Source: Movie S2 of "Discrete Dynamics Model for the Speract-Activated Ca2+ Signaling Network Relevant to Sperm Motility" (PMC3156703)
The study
The authors build a logical network model of the signaling pathway that speract, a peptide from the egg jelly, triggers in the sea urchin sperm flagellum. They delete nodes in the model and test some of the predictions with channel-blocking drugs on live sperm.

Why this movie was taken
It tests the role of a calcium-dependent potassium channel (CaKC). Swimming Strongylocentrotus purpuratus sperm are loaded with the calcium indicator Fluo-4. Speract is released from caged speract (CS, 10 nM) by a 200 ms UV flash. Left panel: CS alone; right panel: CS plus 100 nM iberiotoxin, a CaKC blocker. Pseudocolor shows relative Fluo-4 fluorescence, blue low to red high (bar 282 to 506). One sperm per panel is circled in red; the others were manually erased after photoactivation, so their disappearance is editing. 40x objective; printed clock 0.000 to 4.992 s, about 0.03 s per frame. Scale bar 20 µm. The moment of the flash on this clock is not stated.

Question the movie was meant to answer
Does iberiotoxin alter the calcium signal of a swimming sperm after speract release, and if so, how?

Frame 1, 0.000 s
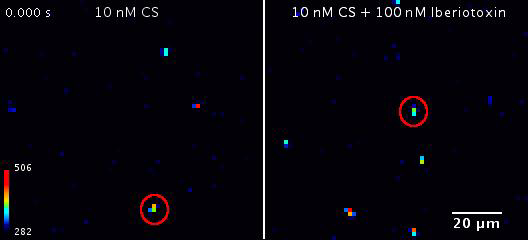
Each bright speck is a sea urchin sperm, a head driven by one beating flagellum, and its Fluo-4 signal reports free Ca2+. From other work, speract binds receptors on the flagellum and raises cGMP, which opens K+ channels and hyperpolarizes the membrane. That frees voltage-gated Ca2+ channels from inactivation and sets up the depolarization that opens them. Ca2+ then enters in repeated pulses, each making the beat more asymmetric and turning the cell. CaKC is proposed to close a feedback loop: Ca2+ opens it, K+ leaves, and the membrane repolarizes so that Ca2+ channels can recover for the next pulse. Blocking it with iberiotoxin should therefore change the size, duration or spacing of the pulses.

At this moment several sperm are visible in each panel, with signals from near the bottom to the top of the scale. The circled control sperm reads mid to high, the circled iberiotoxin sperm slightly lower. That spread probably reflects dye loading, focus and position in the swimming cycle as much as Ca2+, so it is not yet a drug effect. Each cell spans only a few pixels, mostly head by the look of it, and the flagellum is not resolved. This is probably the baseline before speract release, but the flash time is unstated and one frame cannot confirm it.

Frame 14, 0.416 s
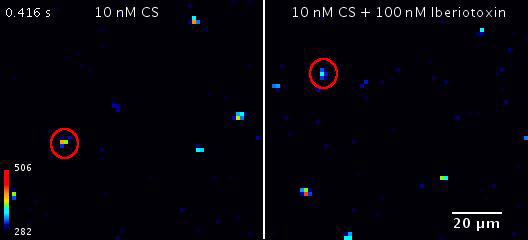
Both circled sperm are cruising along smooth arcs, and neither shows a clear Ca2+ pulse. Each covers roughly 65 µm in 0.4 s, about 160 µm/s, and curves in the same sense, the control through about 130° and the iberiotoxin cell through somewhat more. In other work, unstimulated sea urchin sperm near a glass surface swim in such circles because the flagellum beats with a steady, mild asymmetry. Neither path shows the abrupt turn that a speract-triggered Ca2+ rise would be expected to cause.

Fluo-4 jumps between low-mid and high from moment to moment in both cells. The iberiotoxin cell's lower reading now is within that flicker, which probably reflects the head rolling, shifting focus and few pixels. Uncircled sperm are still present, which supports a pre-flash baseline, since they were erased only after photoactivation. If the blocker is already acting, it leaves resting propulsion and gross Ca2+ largely unchanged in this one cell, as expected if CaKC matters mainly once Ca2+ rises.

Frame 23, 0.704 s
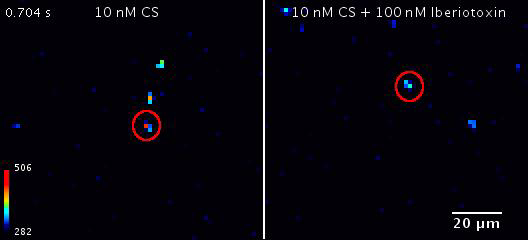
Both circled sperm keep cruising, and still neither shows a distinct Ca2+ pulse or sharp turn. The control swims about 42 µm and turns through roughly 100°, while the iberiotoxin cell covers about 50 µm and turns through roughly 140°. The flagella therefore keep propelling the cells at about 145–175 µm/s with a steady asymmetry. The iberiotoxin cell's slightly tighter curve cannot be assigned to CaKC block from one sperm per condition.

The control's Fluo-4 signal reaches the top of the scale at the end, but in only part of its small image. Uncircled control sperm show similarly brief highs as they swim on, so this is not yet a Ca2+ rise. The iberiotoxin cell still alternates between low-mid and mid-high without a trend.

Neighbours remain, and some leave by swimming out of the field, which still fits the pre-flash baseline. If so, Ca2+ entry is probably too low for CaKC feedback to matter yet.

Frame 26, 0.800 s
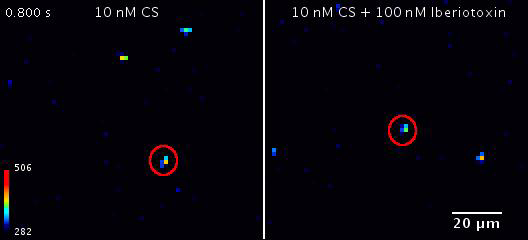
The control sperm's high Fluo-4 reading did not last, so the system still looks unstimulated in both panels. Its signal falls from the top of the scale to mid-high within one frame and stays near there, whereas a real Ca2+ pulse in these sperm typically takes hundreds of milliseconds to clear. The iberiotoxin cell ends only slightly higher, at mid-scale. An uncircled neighbour in the same panel swings between low and high over the same 0.1 s, which shows how large the flicker can be without a sustained rise.

Both circled cells keep swimming, advancing about 16–18 µm. The control's course bends on the last step, but that is a single frame and the iberiotoxin cell's head also weaves from side to side, probably as the beat swings it. Neither amounts to a Ca2+-driven turn. Neighbours remain in both panels, still consistent with the period before erasure, so the frames cannot yet test CaKC's role.

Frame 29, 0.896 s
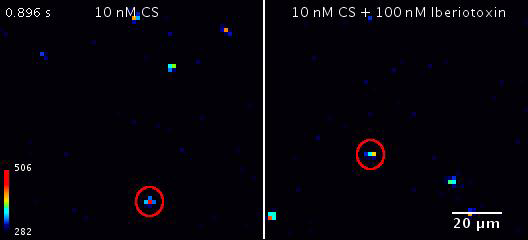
Both sperm still behave as unstimulated swimmers, with no sustained Ca2+ rise or abrupt turn. Their flagella drive the control cell about 17 µm and the iberiotoxin cell about 16 µm in 0.1 s, close to their earlier speeds. The bend noted in the control's course did not grow into a turn, because the cell then runs almost straight. The iberiotoxin cell keeps curving gently in its usual sense, by roughly 25°. With heads only a few pixels wide, this brief difference is not evidence of a drug effect.

The control's Fluo-4 signal drops to mid-scale, then peaks at the top of the scale in a single pixel in the last frame. The iberiotoxin cell moves between low-mid and mid-high. An uncircled iberiotoxin sperm also contains a top-of-scale pixel, so such peaks are not specific to the control and probably reflect focus or head rolling. Neighbours remain, consistent with the pre-flash baseline, in which CaKC feedback is probably little engaged.

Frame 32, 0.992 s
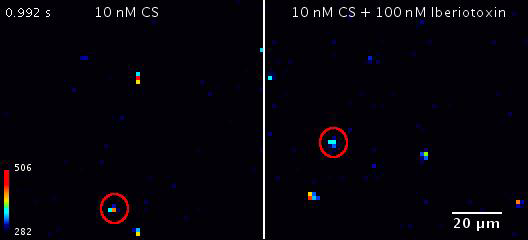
Neither circled sperm shows a sustained Ca2+ rise, so both still look unstimulated. The control's Fluo-4 signal drops from its single-pixel peak to low-mid within one frame, then a pixel returns to high, too fast for a pulse that decays over hundreds of milliseconds. The iberiotoxin cell briefly reads high, then ends low-mid.

The control's flagellum drives it about 14 µm on a nearly straight course. The iberiotoxin cell swims about 17 µm and veers by roughly 45° on the last step, while its signal is falling rather than rising. An uncircled sperm in the same panel bends by a similar amount in the same direction, so this probably reflects ordinary curved swimming plus head weaving, not a Ca2+-driven turn.

Neighbours in both panels also reach high readings, and their continued presence still fits the pre-flash period. The frames therefore give no test of CaKC feedback yet.

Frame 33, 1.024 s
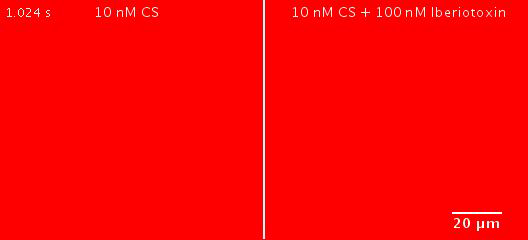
The sperm are now almost certainly being exposed to speract: the UV flash appears to have started between 0.992 and 1.024 s. Both panels jump to the top of the scale everywhere, including the cell-free water, so this is flash light flooding the detector and not Fluo-4 reporting Ca2+. The circled cells cannot be followed while it lasts, about 200 ms if the flash runs its stated length. This supports the earlier reading that everything up to 0.992 s was baseline.

Under the glare, UV is presumably cleaving the cage so that free speract can bind its flagellar receptors. From other work, cGMP then rises and K+ channels hyperpolarize the membrane before Ca2+ entry begins, so the first steps may pass unseen. CaKC should matter only once Ca2+ has risen. Both panels flash together, probably because separate recordings were aligned, so later Ca2+ timing can be compared from a shared start.

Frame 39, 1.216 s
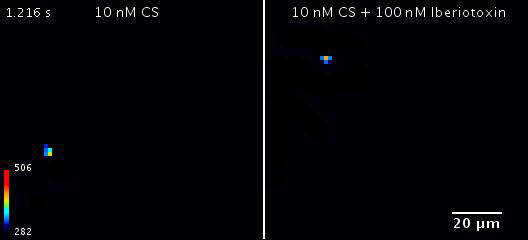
The sperm have now presumably been exposed to freshly released speract for up to 0.2 s, yet neither shows a clear Ca2+ rise. The glare is gone by 1.216 s, consistent with the stated 200 ms flash. One cell remains in each panel, presumably the previously circled one, and the loss of its neighbours is the expected editing. The control's Fluo-4 signal is mostly low to low-mid with one mid-high pixel. The iberiotoxin cell is mostly low-mid with one high pixel. Both fall within the pre-flash flicker, so the small difference is not evidence of a drug effect.

In other work, speract first raises cGMP and opens K+ channels, and the hyperpolarization precedes the main Ca2+ entry. Both cells are probably in or just leaving that delay, with CaKC feedback still little engaged. A brief rise hidden by the glare cannot be excluded, nor can the path swum during it be judged. The next frames should show whether Ca2+ climbs and stays up.

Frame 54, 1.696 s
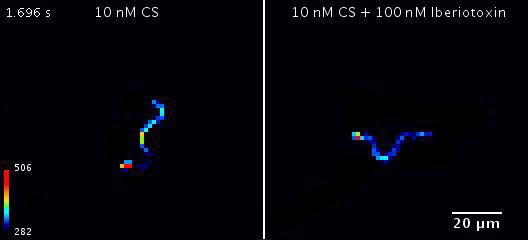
Ca2+ has now risen in both sperm, and both steer more tightly as it appears. Through 1.536 s only the heads show. A piece of the control's distal flagellum appears at 1.568 s, much of it is outlined at 1.600 s when the iberiotoxin cell's is only faint, and by 1.632 s both can be traced along most of their length. The heads rise too: by 1.696 s the control's summed head signal is about 2.8 times and the iberiotoxin cell's about twice its level just after the flash, beyond the baseline flicker. A focus change is unlikely to reveal both flagella together.

The rise begins about 0.5–0.6 s after flash onset, which fits a delay for cGMP production and hyperpolarization before Ca2+ channels open. The iberiotoxin flagellum is dimmer and perhaps one frame later, but one cell cannot establish a drug effect. CaKC probably matters more in shaping what follows than in starting the rise.

Both cells keep swimming at about 165–180 µm/s and sweep roughly 210°. Around 1.6 s each turns at about 600–680°/s on an arc of about 15 µm radius, against averages near 440 (control) and 500°/s (iberiotoxin) and about 20 µm before the flash. This is a moderate turn rather than a sharp pivot. Its timing fits Ca2+ making the beat more asymmetric, as in other work where each turn follows a rapid Ca2+ increase (PMC7093112), and iberiotoxin did not prevent it in this cell.

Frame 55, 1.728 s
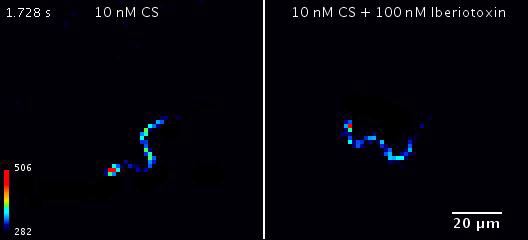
Ca2+ stays elevated in both flagella, which have now been traceable for about 0.1 s, so the rise is not flicker. The flagellar signal is, if anything, still growing slightly in both. The control flagellum holds low-mid to mid readings along most of its length. The iberiotoxin flagellum remains mostly low to low-mid, though bends partway along it are slightly brighter and its far tip has faded, probably because it left focus. Ca2+ channels are presumably still letting in Ca2+ faster than pumps and exchangers clear it, but 0.03 s is too short to show whether CaKC block changes that balance.

Patches brighten on bends in both cells, which may reflect focus or overlap rather than local Ca2+ entry.

The heads advance about 5–6 µm, near earlier speeds. The iberiotoxin head now points almost perpendicular to its previous direction, but its path bends by only about 15° on this step. Beat-driven head swing therefore probably explains most of that reorientation.

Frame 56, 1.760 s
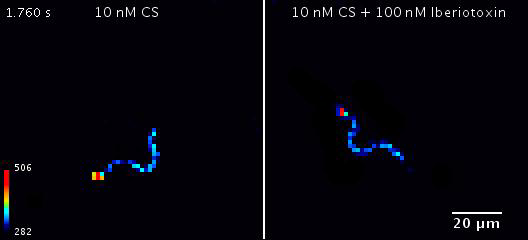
Ca2+ remains elevated in both sperm, with each flagellum traceable along most of its length for about 0.13 s, but the rise is no longer clearly growing. The control flagellum loses its mid-scale patches on the bends and now reads low to low-mid, while its section nearest the head becomes easier to see. That swap favours focus or overlap over local Ca2+ entry. The iberiotoxin flagellum stays low to low-mid, so the brightness gap noted earlier has mostly closed and looks like flicker, not a sign of CaKC block. Both heads keep top-of-scale pixels, and more of the control head now reads high. Entry and clearance of Ca2+ may be near balance, though 0.03 s cannot show this.

Each head advances about 6 µm, so propulsion is undiminished. The iberiotoxin cell moves partly along its new heading while its head swings back, which suggests beat-driven swing accounts for much of the apparent turn at 1.728 s. Neither course tightens further on this step, so the turn that came with the Ca2+ rise is not being extended.

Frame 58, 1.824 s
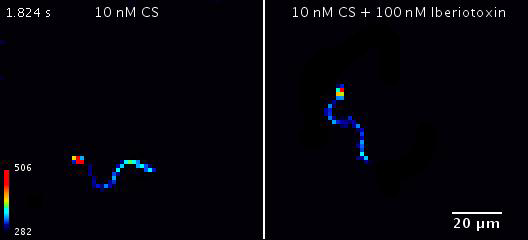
Ca2+ stays raised in both flagella, now traceable for about 0.2 s, but it has stopped climbing: the total flagellar signal is highest at 1.792 s in both cells and slightly lower at 1.824 s. The control flagellum regains mid-scale readings on a crest in its distal half, while the section nearest the head dims. The iberiotoxin flagellum stays mostly low to low-mid. The gap between the cells has thus partly reopened after nearly closing, which fits fluctuation and is not evidence of CaKC block. The control head keeps top-of-scale pixels; the iberiotoxin head loses its own and then regains one.

Both flagella keep driving the cells, about 10 µm for the control and 8–9 µm for the iberiotoxin cell. Both curve in their usual sense, and averaged over neighbouring frames their turning has eased from above 600°/s to roughly 420–450°/s. The turn thus relaxes while Ca2+ is still high, which suggests that beat asymmetry follows the speed of the Ca2+ rise more than its level.

The control's last shape includes a deep bend behind the head, which could be residual Ca2+-driven asymmetry. In other work these flagella beat at tens of hertz, so single frames catch arbitrary phases of the beat and cannot separate the two.

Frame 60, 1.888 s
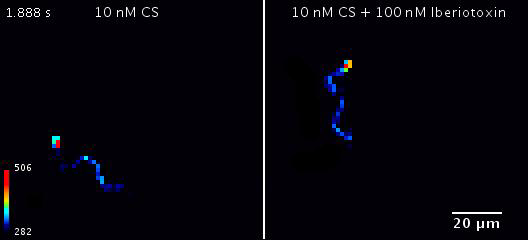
Ca2+ clearance begins to overtake entry in the control flagellum, after about 0.26 s in which both flagella could be traced. The control's total flagellar signal falls by more than 40% between 1.824 and 1.888 s: it loses most of its mid-scale readings and its section nearest the head nearly fades. The iberiotoxin flagellum dips by about a quarter at 1.856 s, then partly recovers and stays low to low-mid. The two look alike again in brightness, so CaKC block has no clear effect on the signal so far, and focus could contribute to so brief a difference.

The control's deep bend is not held behind its head: at 1.856 s that section is nearly straight, with the bend farther back. This weakens the idea that this particular bend was a sustained Ca2+-driven asymmetry, although sampling is too slow to track one wave.

Each head advances about 11–12 µm. The iberiotoxin image is cut off along one edge at 1.888 s, making its last step uncertain. Averaged over neighbouring frames, the control now turns at only about 350–370°/s on a wider arc of roughly 27 µm and the iberiotoxin cell at about 440°/s, so the earlier tightening has given way to straighter swimming.

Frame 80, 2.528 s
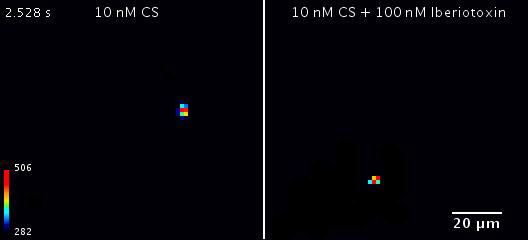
The flagellar Ca2+ rise subsides in both sperm while the heads stay high. Both flagella are dimmer by 1.984 s and mostly low after that. The control's is reduced to fragments by 2.240 s and has vanished by 2.304 s, while a stretch of the iberiotoxin cell's remains then and has gone by 2.432 s. Pumps and exchangers are probably outpacing channel entry, though loss of focus, or a signal falling below display, could mimic this. The 0.1 s lag fits slower recovery with CaKC blocked, but it is too small to attribute to the drug.

Both heads show top-of-scale pixels in most frames, and their summed signals hold at about three times the pre-flash level, which shows sustained elevation. In other work, head Ca2+ outlasts flagellar fluctuations.

Each cell sweeps roughly 230° at about 160–190 µm/s. Both now follow wider arcs than before the flash, up to about 30 µm in radius against 20 µm, and circle around a shifted centre. Tightening at the Ca2+ rise followed by straighter swimming resembles a mild version of the turn-and-run response known from other sea urchin sperm (PMC7093112), and both cells show it, with or without CaKC block.

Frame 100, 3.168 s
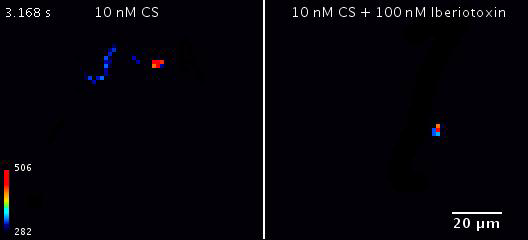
The control sperm begins a second flagellar Ca2+ rise, while the iberiotoxin cell shows none. Apart from a faint distal fragment at 2.656–2.688 s, the control's flagellum is invisible until 2.912 s, when it is faintly outlined; it is traceable at low to low-mid by 3.072 s. At 3.168 s it is slightly dimmer and broken by a gap. Its head signal dips by about a quarter by 2.9 s and then recovers along with the flagellum, which favours real Ca2+ entry over focus alone. The iberiotoxin cell shows only its head, whose signal declines by roughly 30% by 3.1 s.

The control's return, about 1.3 s after its first rise began, is what repeated Ca2+ pulses would give if CaKC helps repolarize the membrane so Ca2+ channels recover. The missing second rise with iberiotoxin fits failed or delayed recovery. One cell per condition, with the flagellum possibly moving out of focus, cannot establish this, and a later rise remains possible. This second control rise is also only about half as strong as the first at its best.

Each flagellum drives its cell at about 165–175 µm/s through a smooth 270° or so. Both cells tighten slightly to about 500°/s and the control then eases, but these rates lie within the pre-flash range and occur with or without flagellar Ca2+, so no steering response can be assigned to the new signal.

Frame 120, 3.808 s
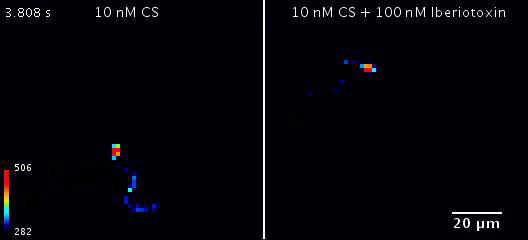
Both sperm now show a renewed flagellar Ca2+ signal: a third rise in the control, and in the iberiotoxin cell the second rise that seemed missing at 3.168 s. The iberiotoxin flagellum appears behind the head at 3.264 s, is traceable but low from 3.360 to 3.712 s, and is breaking up by 3.808 s. At its strongest, about 3.42 s, it reaches only about a third of that cell's first rise, although its head signal climbs back alongside. Ca2+ channels can therefore recover with CaKC blocked, about 1.6–1.7 s after the first rise against about 1.3 s in the control. Other K+ channels might repolarize the membrane.

The control flagellum fades by 3.328 s, reappears as fragments at 3.584 s, is outlined along most of its length from 3.616 s, and reaches mid to mid-high around 3.65–3.75 s, about as strong as its first rise. It falls to low-mid by 3.808 s. Staying bright through several beat shapes makes this a real rise rather than flicker, and its decline is about as fast as that of the first. Focus could still shape it. Both heads keep top-of-scale pixels in most frames.

Both cells swim about 175–180 µm/s and turn roughly 240–250°. Each tightens to about 500°/s near 3.6 s and then swims straighter, the control more so. This lies within the pre-flash range, so a steering difference is not evident.

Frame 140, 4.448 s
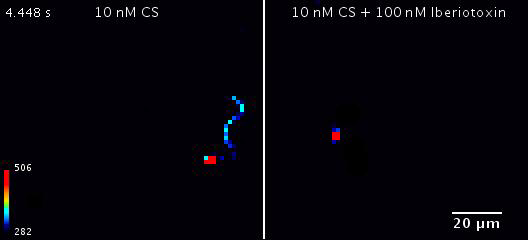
The control sperm's flagellar Ca2+ rises again while the iberiotoxin flagellum stays dark. Both flagellar signals are nearly gone at 3.904 s and invisible at 4.032 s. The control's returns by 4.128 s and persists through 4.448 s, when low-mid to mid readings span most of its length. That is about 0.5 s after it last reappeared, so the 1.3 s spacing suggested earlier is not a fixed period. Persistence across several beat shapes favours real Ca2+ entry over flicker, though drift through focus could still contribute.

The iberiotoxin cell shows only its head, still with top-of-scale pixels except for a slight dip at 4.352 s. Fewer flagellar rises would fit blocked CaKC slowing repolarization, leaving Ca2+ channels longer inactivated, but this is one cell per condition and a later rise is possible.

Both cells swim at about 155–165 µm/s, turning smoothly through roughly 215°. The extra flagellar Ca2+ therefore produces no visible steering difference.

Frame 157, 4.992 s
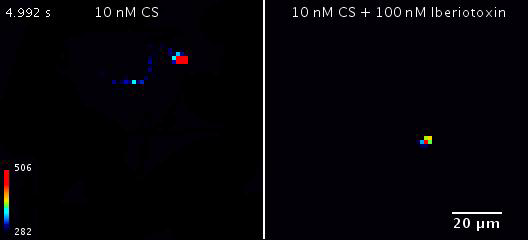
Ca2+ in the control flagellum stays raised but is probably declining, while the iberiotoxin flagellum remains invisible to the end. The control's reads low-mid along much of its length at 4.544 s and mostly low by 4.992 s, about half its earlier total, so clearance may be overtaking entry. It has now been traceable for about 0.86 s, which favours real elevation over flicker. The control head stays largely at the top of the scale, at about five times its pre-flash signal, whereas the iberiotoxin head is about half as bright, has fewer top-of-scale pixels from 4.736 s and ends mostly at mid-scale. That could be falling Ca2+, though focus drift could dim head and flagellum together.

Both cells swim at about 165–180 µm/s, turning smoothly through roughly 200°, so the Ca2+ difference has no visible steering effect.

Overall, the iberiotoxin cell shows two flagellar rises against four in the control. Its first rise was as strong as the control's, its second came later and was about a third as strong as its first, and none followed. This fits CaKC helping Ca2+ channels recover between rises, but the second rise argues against an absolute requirement, and one cell per condition cannot establish a drug effect.

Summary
Speract released by the flash should raise cGMP in the flagellum, open K+ channels and hyperpolarize the membrane, so that Ca2+ channels recover from inactivation and then open. CaKC is proposed to repolarize the membrane between pulses. Until 0.992 s both sperm swam in arcs of about 20 µm radius with flickering head Fluo-4 and no visible flagellum. Glare from 1.024 s marks the flash; it was gone by 1.216 s. Flagellar Ca2+ appeared from 1.568 s (control) and 1.600 s (iberiotoxin), was strongest near 1.79 s with about equal totals in both, and faded from view by 2.304 s (control) and 2.432 s (iberiotoxin). As it appeared, both cells turned faster, to about 600–680°/s against pre-flash averages of about 440–500°/s, then swam on wider arcs. The control flagellum rose again from about 2.912 s, 3.584 s and 4.096 s, the last lasting to 4.992 s. The iberiotoxin flagellum returned once, dimly, from 3.264 to about 3.9 s. Head signals at least doubled with the first rise and stayed high; the control's climbed further, to about five times baseline, and the iberiotoxin cell's stayed near three times.

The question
The movie answers partly. Iberiotoxin did not prevent the first flagellar Ca2+ rise, weaken its peak or delay it by more than about a frame, and the treated cell still made its early turn. Afterward it showed one further rise, about a third as strong as its first and starting at 3.264 s, against three further rises in the control, the next at about 2.912 s. This fits CaKC helping Ca2+ channels recover between rises, without being absolutely required. One cell per condition, a display floor and possible focus drift mean these two cells alone cannot assign the difference to the drug. The companion whole-field recording agrees: after the flash about two flagella are lit per frame with speract alone and fewer than one with iberiotoxin. The authors later summarized their experiments as showing longer intervals between Ca2+ oscillations with iberiotoxin and, by qualitative impression, lower average Ca2+ (PMC5484689).

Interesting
1. Turning peaked as flagellar Ca2+ first rose and relaxed while Ca2+ was still high, and later rises brought no turning beyond the pre-flash range. Steering may follow how fast Ca2+ rises rather than its level. Confidence is moderate for the early turn in both cells and low for the cause. Test: track curvature and flagellar Ca2+ together at higher frame rate across speract doses.

2. Head readings stayed high while flagellar signal came and went, so the head may clear Ca2+ more slowly or take it up from the flagellum. Confidence is low to moderate, since the thicker head holds more dye and tolerates defocus better. Test: use a ratiometric indicator on immobilized sperm, with and without inhibitors of Ca2+ pumps and exchangers.

3. Average Ca2+ looked lower, not higher, with iberiotoxin, although blocking a repolarizing K+ channel might be expected to prolong Ca2+ entry. The authors' first model predicted higher Ca2+, and a later version with the pH-sensitive channel CatSper gave lower Ca2+ and longer periods (PMC5484689). The second rise under iberiotoxin suggests other K+ channels can repolarize the membrane, or that block was incomplete. Confidence is low. Test: record voltage, pH and Ca2+ in many cells across iberiotoxin doses, with blockers of CatSper and other K+ channels.

